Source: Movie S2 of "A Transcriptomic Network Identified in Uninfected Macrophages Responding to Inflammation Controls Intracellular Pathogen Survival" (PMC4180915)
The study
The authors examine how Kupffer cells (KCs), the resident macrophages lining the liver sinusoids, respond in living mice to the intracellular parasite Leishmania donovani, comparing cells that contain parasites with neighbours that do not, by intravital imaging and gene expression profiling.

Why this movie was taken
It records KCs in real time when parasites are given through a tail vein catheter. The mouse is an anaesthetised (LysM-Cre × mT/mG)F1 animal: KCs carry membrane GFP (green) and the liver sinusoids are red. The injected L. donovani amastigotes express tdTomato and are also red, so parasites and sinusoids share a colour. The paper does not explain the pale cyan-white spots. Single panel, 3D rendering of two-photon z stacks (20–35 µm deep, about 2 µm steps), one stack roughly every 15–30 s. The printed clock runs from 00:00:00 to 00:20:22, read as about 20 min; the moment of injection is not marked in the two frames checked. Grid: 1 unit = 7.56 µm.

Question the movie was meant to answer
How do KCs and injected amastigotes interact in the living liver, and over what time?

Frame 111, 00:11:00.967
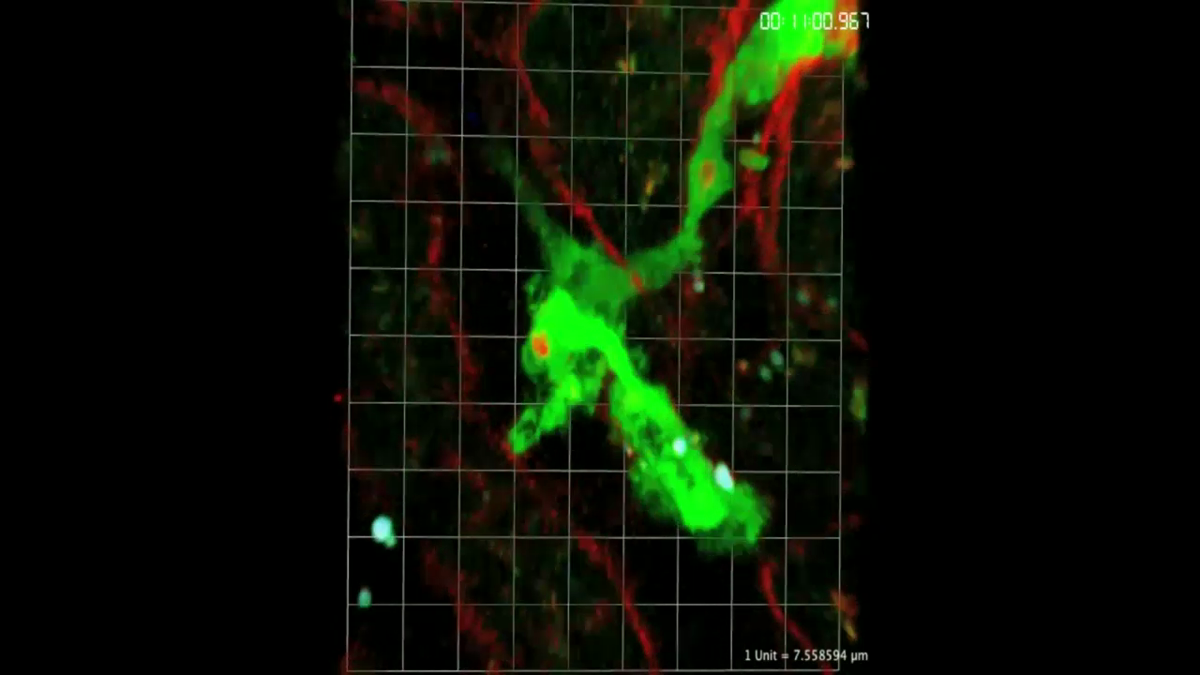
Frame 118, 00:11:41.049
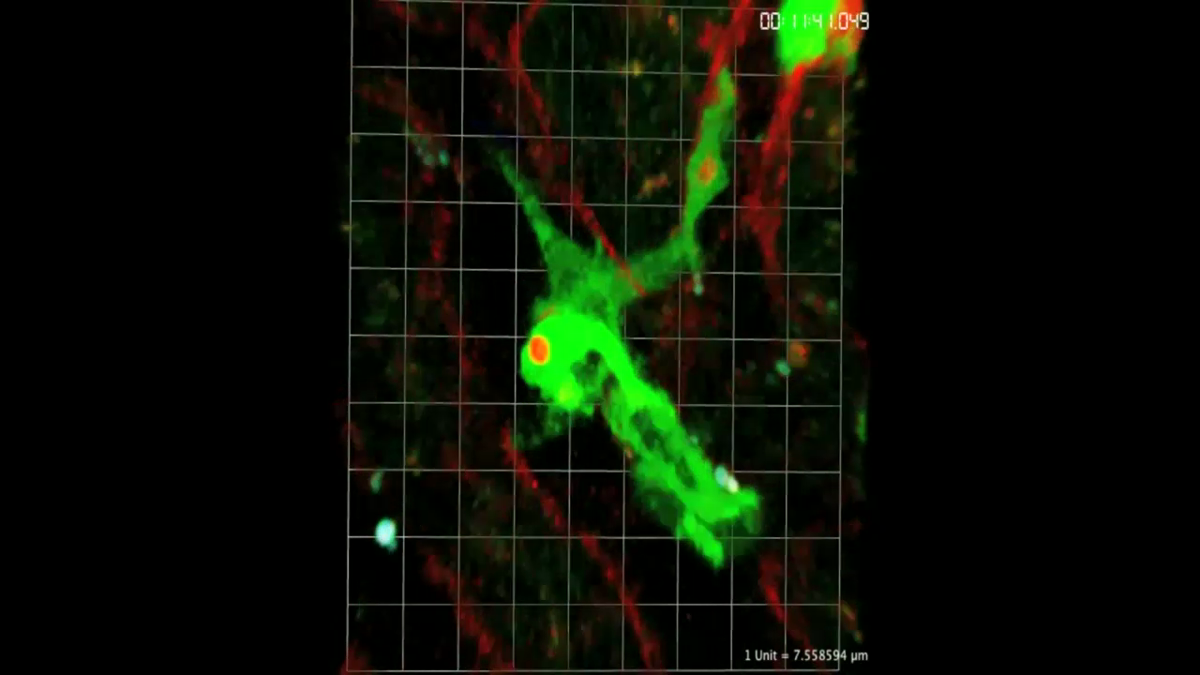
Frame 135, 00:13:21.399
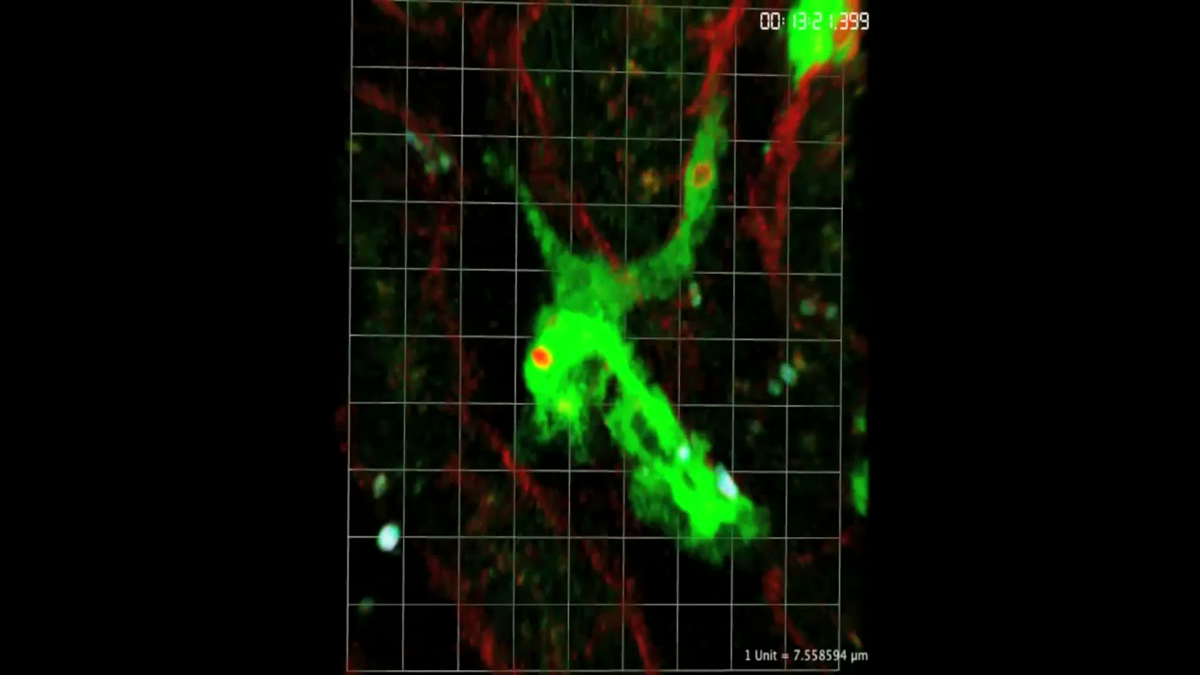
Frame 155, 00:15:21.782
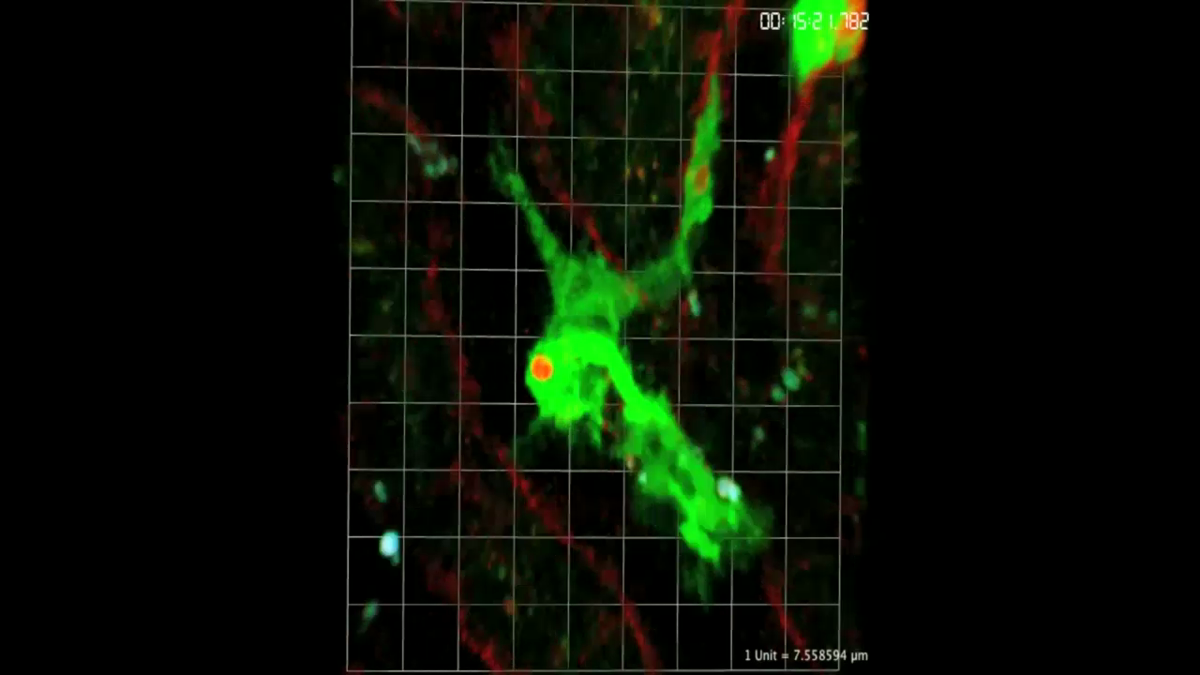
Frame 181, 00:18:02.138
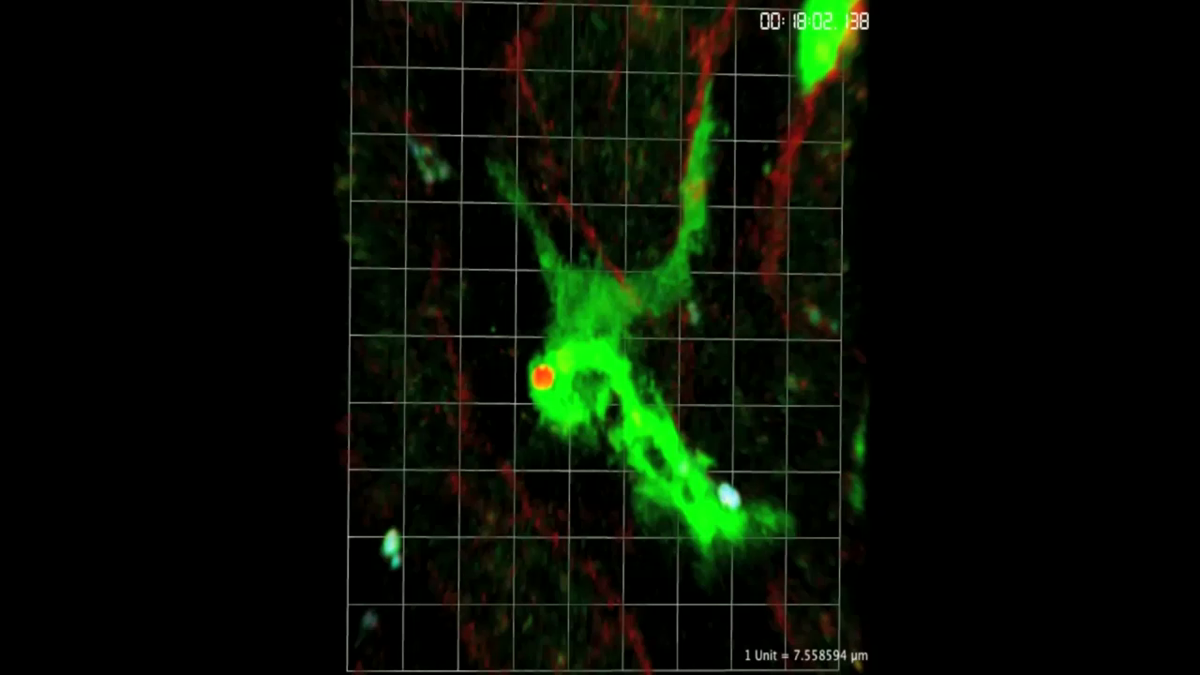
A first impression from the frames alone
Cargo stays at the cell margin and its outer membrane cover thins, with no inward transport. Membrane GFP outside the body is about 2 µm thick at 10:20, about 1 µm at 11:00–11:20, about 0.7 µm by 18:02, and very little at 20:22. The body also changes from oval to round. Phagosomes in many macrophages move toward the cell centre within minutes, so a cargo staying at the surface for almost eleven minutes is notable. The phagosome may be held by cortical actin, delayed by the parasite, incompletely closed, or left near the edge as the lobe shrinks. The brief recovery at 20:02 argues against simple expulsion.

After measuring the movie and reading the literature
Swallowed parasite stays near Kupffer cell's edge
In one liver macrophage a swallowed parasite stayed about 2 µm inside the cell's projected edge for about ten minutes with no long run inward, but its sudden late loss of cover comes in a stack that was probably shifted, and slow or paused early transport of swallowed particles this size is already known.

What this movie cannot test comes first: whether the phagosome closed, matured or moved in depth, and whether beads or dead parasites would behave the same. Everything below concerns one cell with two cargos.

The Kupffer cell captures a red amastigote at about 9:40 and has wrapped it by 10:20. The first reader saw it stay at the margin while its outer cover thinned almost to nothing. The first part stands; the second stands only in part.

The file repeats each 20 s stack, leaving 33 independent views. After correction for about 4 µm of drift with three pale bodies, the main cargo slips about 1 µm along the margin and slightly outward. Its centre keeps about 1.9-2.0 µm from the projected edge for nine minutes and it rounds up. The second cargo, in the upper-right arm, also remains there, but comes 1.5 µm nearer the cell body, nearly all of it sideways as the arm narrows. So 0 of 2 cargos made a long inward run.

The cover falls from 2.2 to 0.7 µm between 10:20 and 11:20, as a collapsing engulfment ruffle would, though the view also changes just before 10:20. Later decline in normal views is slight and follows shrinkage of the lobe. At 11:00, 16:42, 19:42 and 20:22 the cargo abruptly appears about half size or less while a lower-left process brightens and the rest of the cell hardly changes. The first three reverse within 20-40 s. Tissue moving within the stack is the likely cause, so the drop at 20:22 and the 20:02 'recovery' are not good evidence of membrane change. One result favours the reader: among these shifted views alone, the cargo is barer at 16:42 and 20:22 than at 11:00 and 13:21. Some real thinning, or an incompletely closed cup, is not excluded.

The paper reports uptake in about 20 s and shows this cell, but Figure 2A stops at 10:20, Figure 2B is too coarse, and the supplement concerns gene expression. Bead studies already describe slow first minutes, long pauses and phagosomes without an inward run. Leishmania lipophosphoglycan can impair transport, but actin retention and arrested maturation belong to promastigotes.

Verdict: a real, mostly ordinary early phagosome at the cell edge, seen in one living Kupffer cell. The dramatic ending is probably a shifted stack. The cause is untested. Raw z stacks scoring cargo depth in many cells, with beads alongside, would decide.

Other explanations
1. Plane or stack shift explains the 20:22 loss and the 20:02 recovery (0.8; not the whole movie). For: four reversible or terminal events with a joint signature. Against: weak signature at 19:42 and 20:22; no stack after 20:22; tissue motion is inferred, raw z data are absent.
2. Inward movement in z hidden by projection (0.25). For: 2 µm z steps, one rendered view. Against: cargo stays bright and sharp in normal views; no displacement of the main cargo goes inward in the plane.
3. Parasite-imposed hold-up through actin or dynein (0.10). For: purified Leishmania lipophosphoglycan lowers late-phagosome motion. Against: those effects are described for promastigotes, while amastigote vacuoles mature. No bead or dead-parasite cell was filmed here.
4. Incompletely closed cup (0.15). For: thin cover, bare edge in shifted views at 16:42 and 20:22. Against: green ring in normal views, retained ten minutes; the authors call uptake complete in about 20 s. Untested.
5. Expulsion beginning at 20:22 (0.05). A faint second red body lies lower-left; movie ends.
6. Bleaching or saturation contributing to late thinning (0.2). Field mean red falls 34.8 to 14.4, but cargo red stays 231-238 in normal views; lobe green is saturated.

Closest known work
Nearest: PMC5719076 (opened): 1, 2 and 3 µm bead phagosomes in cultured macrophages; 2 µm beads 53% extended pauses, 3 µm beads mostly inward. Same: early transport and pausing at this size. Left as new here: only the setting, live amastigotes in a Kupffer cell in the living liver, two cargos in one cell.
PMC9512794 (opened): minutes of slow microtubule-independent movement, then centripetal runs; some phagosomes none. Engineered particles, in vitro.
PMC4752818 (opened): L. donovani lipophosphoglycan blocks late-phagosome dynein transport. Purified glycolipid.
PMC3445913 (opened): promastigote phagosomes gather F-actin; amastigote ones become phagolysosomes.
PMC9525399 (opened): nanoparticles caught by Kupffer protrusions in living liver and rapidly engulfed into the cell body. 100 nm particles; this runs against a general Kupffer-cell delay.
PMC7386624 (opened): microtubules and L. infantum vacuole formation; promastigotes, hours.
PMC2837408 (opened): tdTomato L. donovani in Kupffer cells at day 14; no early phagosome tracking in passages read.

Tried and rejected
Phase-correlation drift (about 1.9-2.4 µm in y) disagreed with pale bodies (3.7-4.7 µm), probably held back by the fixed grid; rejected. A threshold-80 mask took in grid lines; replaced by green minus blue. First arm-cargo tracker jumped; replaced by a constrained one, still off in a few stacks such as frame 142. The earlier statement that the second cargo simply stays put was narrowed after a check. The lower-left process area as continuous focus proxy correlates only weakly with cargo area (rho -0.31, p 0.09). Shifted stacks were chosen by eye and include 13:21, a weak case (cargo area 0.79). Naive movie has no cargo. Searches found no direct match for Kupffer phagosome position in vivo.

